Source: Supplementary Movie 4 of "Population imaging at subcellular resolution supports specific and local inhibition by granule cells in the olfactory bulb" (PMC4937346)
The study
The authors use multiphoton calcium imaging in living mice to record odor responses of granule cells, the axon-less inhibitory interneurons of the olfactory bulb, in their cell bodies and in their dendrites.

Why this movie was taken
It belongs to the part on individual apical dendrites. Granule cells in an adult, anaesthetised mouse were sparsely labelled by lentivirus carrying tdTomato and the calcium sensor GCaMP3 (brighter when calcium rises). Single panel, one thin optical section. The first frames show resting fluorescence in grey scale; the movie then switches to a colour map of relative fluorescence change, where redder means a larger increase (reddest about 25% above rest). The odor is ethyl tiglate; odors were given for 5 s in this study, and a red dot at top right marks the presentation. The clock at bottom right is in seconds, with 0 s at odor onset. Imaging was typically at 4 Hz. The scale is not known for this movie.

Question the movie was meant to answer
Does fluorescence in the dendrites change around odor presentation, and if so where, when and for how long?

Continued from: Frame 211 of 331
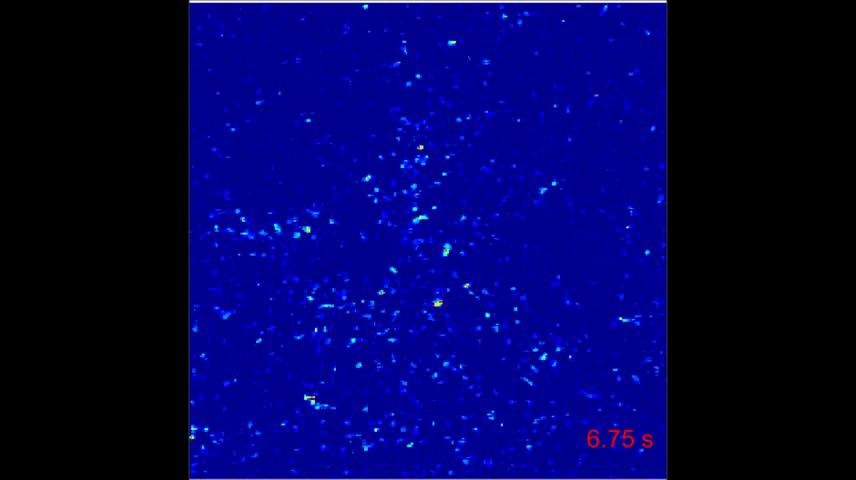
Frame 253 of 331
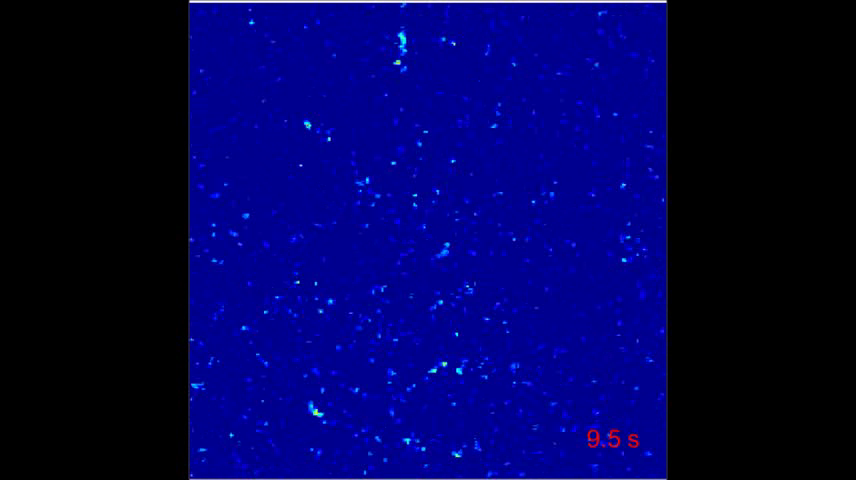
The granule cell dendrites have largely returned to rest by 8 s, about 3 s after the odor should have ended. At 7 s the central branches show a short lit stretch, but their overall signal is no higher than at 6.75 s, and the side process carries only faint beads. By 7.5 s both are mostly gone, and they do not recover coherently through 9.5 s. The strong spot below the centre is among the last to go: clear at 7 s, weak and intermittent to 7.75 s, then lost in scattered flicker.

Mitral and tufted cell drive has probably fallen enough for pumps and exchangers to restore resting calcium. The tail probably reflects the last lingering odor or network firing, with calcium clearance and GCaMP3 kinetics adding a smaller part.

Other structures now stay lit while the branches are quiet: the compact body, which peaks at 8.5 s, the compact bright object near the top, and a faint beaded line along the upper branch that ignored the odor. Each lights mainly along the same flank, and the fading odor pattern had moved slightly the same way, so slow sideways tissue drift probably explains them. They are not evidence of a prolonged odor response.

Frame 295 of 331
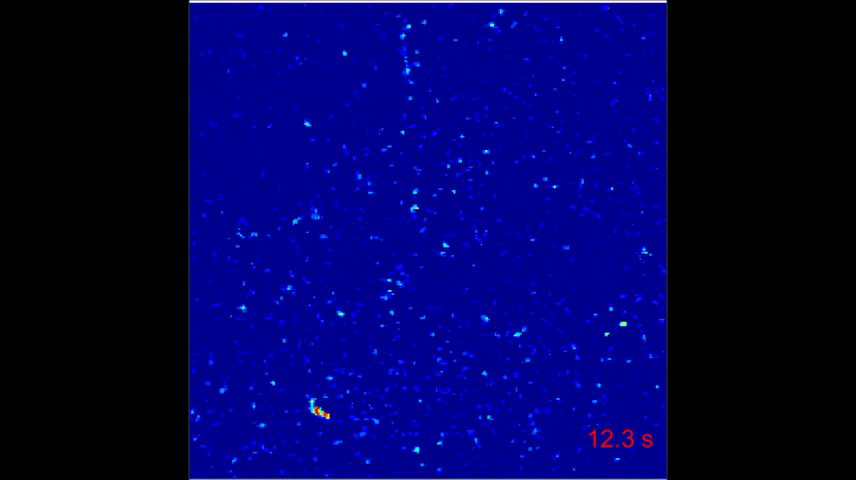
The granule cell dendrites remain near rest from 9.5 to 12.3 s, with no second response along the central branches or the side process. Points there are scattered and change from sample to sample, so mitral and tufted cell drive has probably stayed too low to raise calcium detectably across these branches.

Two upper sites are less quiet. A faint beaded line recurs along the upper branch that had not joined the odor response, and the compact bright object beside it lights intermittently. Their repeated positions are hard to attribute to photon noise alone. Both are lit mainly along one flank, the same flank as on other bright objects, which is what slow sideways drift would produce; spontaneous calcium is the weaker explanation.

The compact body behaves the same way. It is often strong from 9.8 to 12.3 s, almost absent at 11.3 s and strong again at 11.5 s, changing outline as it goes. Drift along its edge with photon noise on top would explain both the raised level and the flicker, which is not in step with the other bright objects. With the branches quiet, nothing here points to a renewed odor response.

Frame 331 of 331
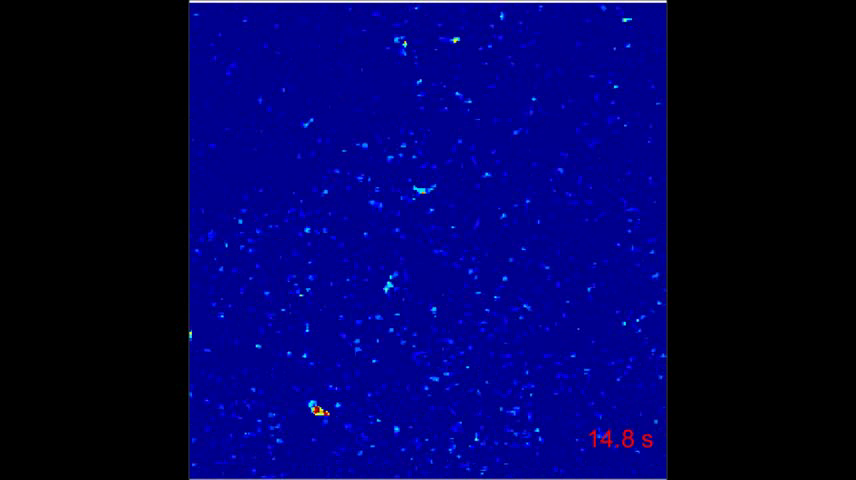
The granule cell dendrites stay near rest to the end of the recording, almost 10 s after the odor should have stopped, with no coordinated rise along the central branches or side process. A compact bright point just below the central branches flashes at 12.8 s, is gone by 13 s and recurs weakly at 13.5 s and clearly at 14 and 14.3 s. Such isolated blinking could involve spontaneous input, but noise and slight displacement of so bright an object are likelier. The compact bright object near the top also returns intermittently.

The compact body drops from strong to almost absent between 13.5 and 13.8 s, then recovers by 14.3 s. It keeps lighting along the same flank as the other bright objects, which favours slow tissue drift with noise over calcium.

In this single trial, the response was first detectable at 1 s and clear at 1.25 s, reached its widest extent at about 2.25–3 s, held with a slow decline and a partial rebound at 5 s, and had largely ended by 8 s. It followed some labelled branches and left an equally bright upper branch untouched. Sustained mitral and tufted cell input probably drove it. Signal between beads points to calcium along the main branches, not only in spines, but the movie cannot show where it entered.

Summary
Granule cells have no axon; their apical dendrites receive glutamate from mitral and tufted cells and return GABA at reciprocal spines, so dendritic calcium bears on where inhibition is released. These dendrites showed no coordinated calcium rise from -4.75 s to 0.75 s after ethyl tiglate onset. A faint rise at 1 s became clear at 1.25 s, first along an oblique process; the central spine-studded branches and the process entering from the side followed about 0.5 s later. Signal was most widespread at about 2.25–3 s, then declined slowly, with a partial rebound at 5 s. Activity continued to about 6 s, fell by 6.75 s and was mostly gone by 7.5–8 s, with no coherent return by 14.8 s. Sustained mitral and tufted cell input probably drove the response. Its start and its end both lag the odor mark by just over 1 s, so delivery and breathing probably explain most of the delay and the tail. From about 4.5 s the tissue drifts slightly sideways, which probably explains the late signal on the compact body and a few bright upper structures.

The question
Yes: dendritic fluorescence rises around the odor, mainly in the central branches, the process running up from them, the side process and several spots below the centre. The rise is clear about 1.25 s after onset (frame 129), established by 2 s (frame 140), near its widest at 2.75 s (frame 151), outlasts the odor at 5.75 s (frame 196) and is nearly gone by 8 s. It lasts about 5 s at half height and roughly 6–7 s in all. The movie answers where, when and how long clearly at branch scale for this trial. Pooled over samples, the stretches between beads gain almost as much as the beads relative to resting brightness in the central and side branches, which favours branch-wide calcium there. At spine scale it answers only partly: noise, blur and 4 Hz sampling hide where calcium enters. Reliability and odor specificity are untested.

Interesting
First, some labelled dendrites do not join in: the bright upper branch beside the central arbor shows no detectable rise, although its resting signal is as strong as that of responding branches, and the process opposite the side process responds at less than half their strength for its brightness. They may belong to cells receiving less input, or be inhibited. I am confident of the difference, but not its cause; volume reconstruction, repeated trials and several odors would test it.

Second, branches respond in order: the oblique process rises about half a second before the central and side branches and is back at rest first, by 6.75 s, while a spot below the centre, already lit at 1.25 s, lasts until about 7.75 s. Different inputs, different cells or different calcium clearance could explain this; I am moderately sure of the order. Fast line scans through spine and shaft, with tdTomato as a movement reference, could tell.

Third, the compact body flickers independently of odor and of other bright objects, then stays brighter late in the movie along one flank. Photon noise plus slow drift of a bright, perhaps autofluorescent, object is likelier than spontaneous calcium. GCaMP3-to-tdTomato ratios, emission spectra and blank trials would separate these.

